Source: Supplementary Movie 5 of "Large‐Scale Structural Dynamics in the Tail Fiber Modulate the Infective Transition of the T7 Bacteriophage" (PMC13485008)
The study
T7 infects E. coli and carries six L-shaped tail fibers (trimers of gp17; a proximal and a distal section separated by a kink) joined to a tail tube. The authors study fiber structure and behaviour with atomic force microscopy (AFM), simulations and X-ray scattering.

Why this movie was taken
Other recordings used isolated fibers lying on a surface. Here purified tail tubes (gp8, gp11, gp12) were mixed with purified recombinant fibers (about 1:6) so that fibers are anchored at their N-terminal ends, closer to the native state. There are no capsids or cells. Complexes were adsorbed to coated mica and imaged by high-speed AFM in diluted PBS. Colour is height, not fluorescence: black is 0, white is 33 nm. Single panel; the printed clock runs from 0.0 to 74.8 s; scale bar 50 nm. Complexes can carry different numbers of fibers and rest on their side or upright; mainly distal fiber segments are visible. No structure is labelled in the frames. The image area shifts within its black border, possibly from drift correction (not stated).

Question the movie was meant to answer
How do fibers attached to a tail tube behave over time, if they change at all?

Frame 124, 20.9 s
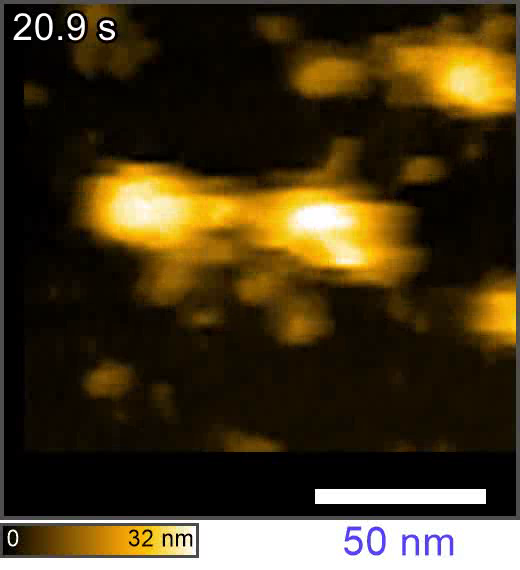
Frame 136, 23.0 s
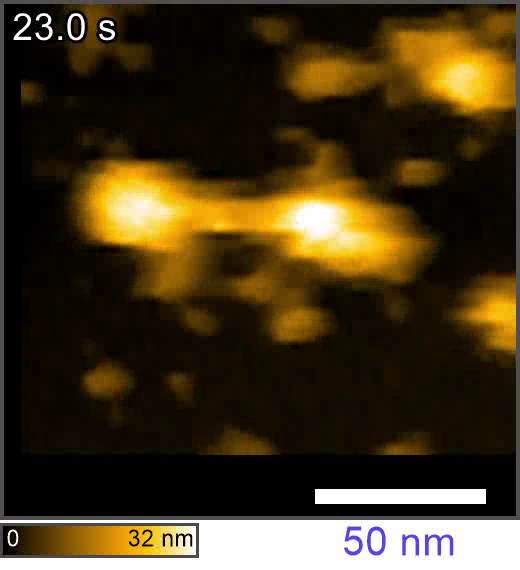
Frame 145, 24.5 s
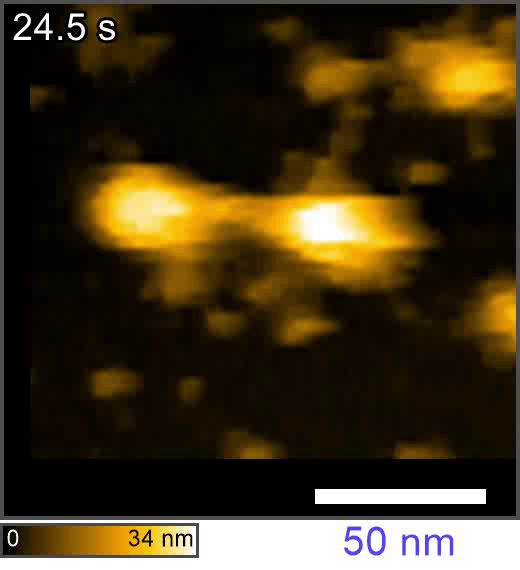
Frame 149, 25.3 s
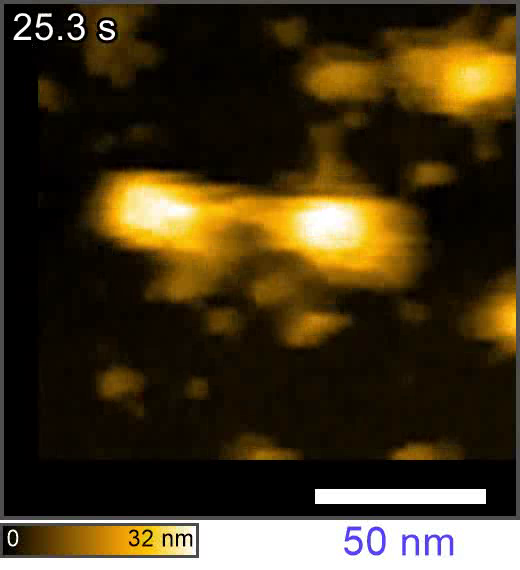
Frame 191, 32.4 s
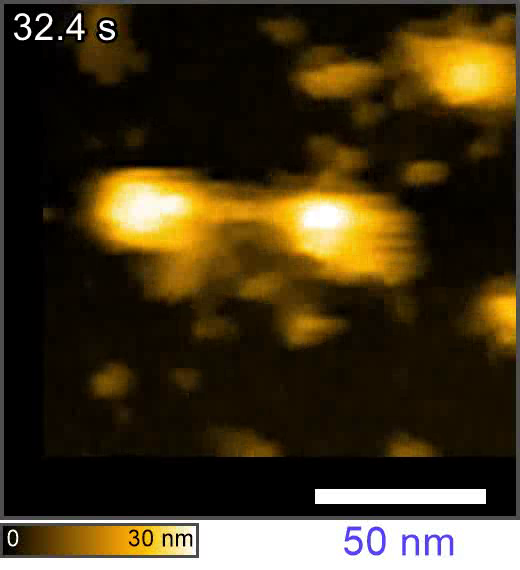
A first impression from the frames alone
The fiber candidate briefly becomes a long straight column that reaches another complex. A thin column spans toward the neighbour at 24.5 s, is lost, and reappears at 25.5 s as a continuous column of about 26 nm for one scan, against a usual visible length of about 17-20 nm. This could be one L-shaped fiber opening at its kink so that part of the proximal section joins the visible reach, a normally hidden part sliding out, or a second fiber meeting it end to end. If it is one fiber, the L shape is not rigid when anchored.

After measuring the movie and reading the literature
Long fiber column is probably two objects
The thin column that briefly joins two phage tail complexes is more likely the usual short visible fiber meeting a second small object, which had appeared beside the neighbouring complex two seconds earlier, than one fiber straightening, but whether the two truly stick together is untested.

What is missing comes first. No test here can identify the second object, and the seam that the first reader named as a refuting result proved uninformative: the column in frame 151 has a 0.8 nm step at the patch edge, but 87% of 61 lone-fiber scans have steps of 0.6 nm or more. The case against a single rod therefore rests on timing and on seeing two objects.

The question was whether an anchored T7 tail fiber can briefly open from an L into a long rod. The column is real: at 25.5 s a ridge 6-7 nm high spans about 24-26 nm to the neighbouring complex for one scan.

Between 23.2 and 23.5 s, before the window the reader chose, a new object enters the gap, then settles as a patch at the neighbour's lower edge for the remaining 51 s. In scans just before and after the column, patch and fiber are seen apart. Joining occurs in 8 of 294 scans: 0 of 92 before the patch, 8 of 132 up to 57 s, and 0 of 70 afterwards, when the visible fiber had shrunk. Before the patch the fiber already reached up to 17-20 nm, roughly to where the patch edge later lies. From the 5 s before to 26-31 s, visible fiber volume changed by -9 nm3 (95% CI -46 to +29) while the gap gained 241 nm3.

Two results cut against a simple reading. Fiber volume dipped in frames 143, 146 and 148 while the patch settled, so a transfer of material cannot be fully dismissed. And random overlay of fiber and newcomer images joined in only 0-0.7% of trials, against 6 of 128 observed. The overlay used unmerged scans and is biased low, yet it leaves room for attraction or extra reach.

I commit to a two-object column at about 78%. Seen: two objects, and joins only after the second one comes. Inferred: that the long column is their sum. Untested: the newcomer's identity, binding, and any force. This concerns one pair of complexes and no wider group.

The paper uses this recording only for bending and twisting at 18-19 s (Fig. 7d) and reports hinge opening and straightening on isolated fibers (Figs 4, 5), so flexibility of the L is already its claim. Apart from the source, the nearest opened paper describes apparent fiber contact between particles of phage 7-7-1. Left as new is a brief joining of two objects in one field, of minor interest until well-separated and paired complexes are compared.

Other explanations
A. One fiber opens at its kink and spans the gap in frame 151: about 9%. For: real straightening in isolated fibers (Fig. 5, Movie S3); straight column; joins exceed passive line-up. Against: the patch region is separately occupied before and after, and no scan in 92 without it spans the gap. A straightened fiber lying over or beside the patch cannot be strictly excluded.
B. A hidden part of the same fiber slides out: about 4%. Hidden proximal length is real (24 nm in isolated fibers), so conserved visible volume does not rule this out; reach stays within about 20 nm in the 92 scans without the patch.
C. The patch is a piece shed by this fiber: about 6%. For: the fiber's left hook lay beside the newcomer in frames 137-142, and fiber volume dipped in frames 143-148. Against: volume recovers to 98% at 26-31 s with the patch still present; the hook is seen again. Replacement by another arm could mimic this.
D. Scan artefact: about 3%. Against: the patch lasts 51 s, and streaks run horizontally whereas the column is vertical. A column is built line by line from a moving fiber, so its straightness in one scan is weak evidence.

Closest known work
PMC13485008 (source, opened): nearest. Same movie and fiber; bending, twisting, and isolated-fiber straightening. Left as new: the newcomer at 23.5 s and 8 of 294 joined scans, in one pair.
PMC12796354 (opened, keyword passages): capsid fibers of phage 7-7-1 seem able to interact with fibers of other particles in tomograms. Same: fiber contact between particles. Different: capsid fibers, another phage, static images, whole virions.
PMC9569847 (opened, keyword passages): T7 on cells by AFM, six anchored fibers, walking or rolling search. No fiber-to-fiber contact in the passages read.
PMC4690869 (search abstract only, not opened): L-shaped T5 fibers, structural.

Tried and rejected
Seam test: rejected as uninformative, since lone fibers show larger steps. Chance line-up: tested with shuffled composites and found too rare (0-0.7% against 2.3-4.7% depending on threshold), limited by unmerged donors and few events. Material conservation: holds for 26-31 s but not during frames 143-148. Duplicate-frame check: every third frame repeats. Native pixel size was masked by compression blocks. Heights came from the colour bar with a fixed 32 nm full scale although the printed maximum drifts between 30 and 35 nm, so they carry roughly 5-10% error. Path minima are unreliable where the path touches the neighbour's edge (frames 140, 149). The neighbour blob's centre moves 11 px and its volume falls 4% as the patch settles, but its window is near the patch, so this does not show the newcomer's origin. Searches found no direct match.

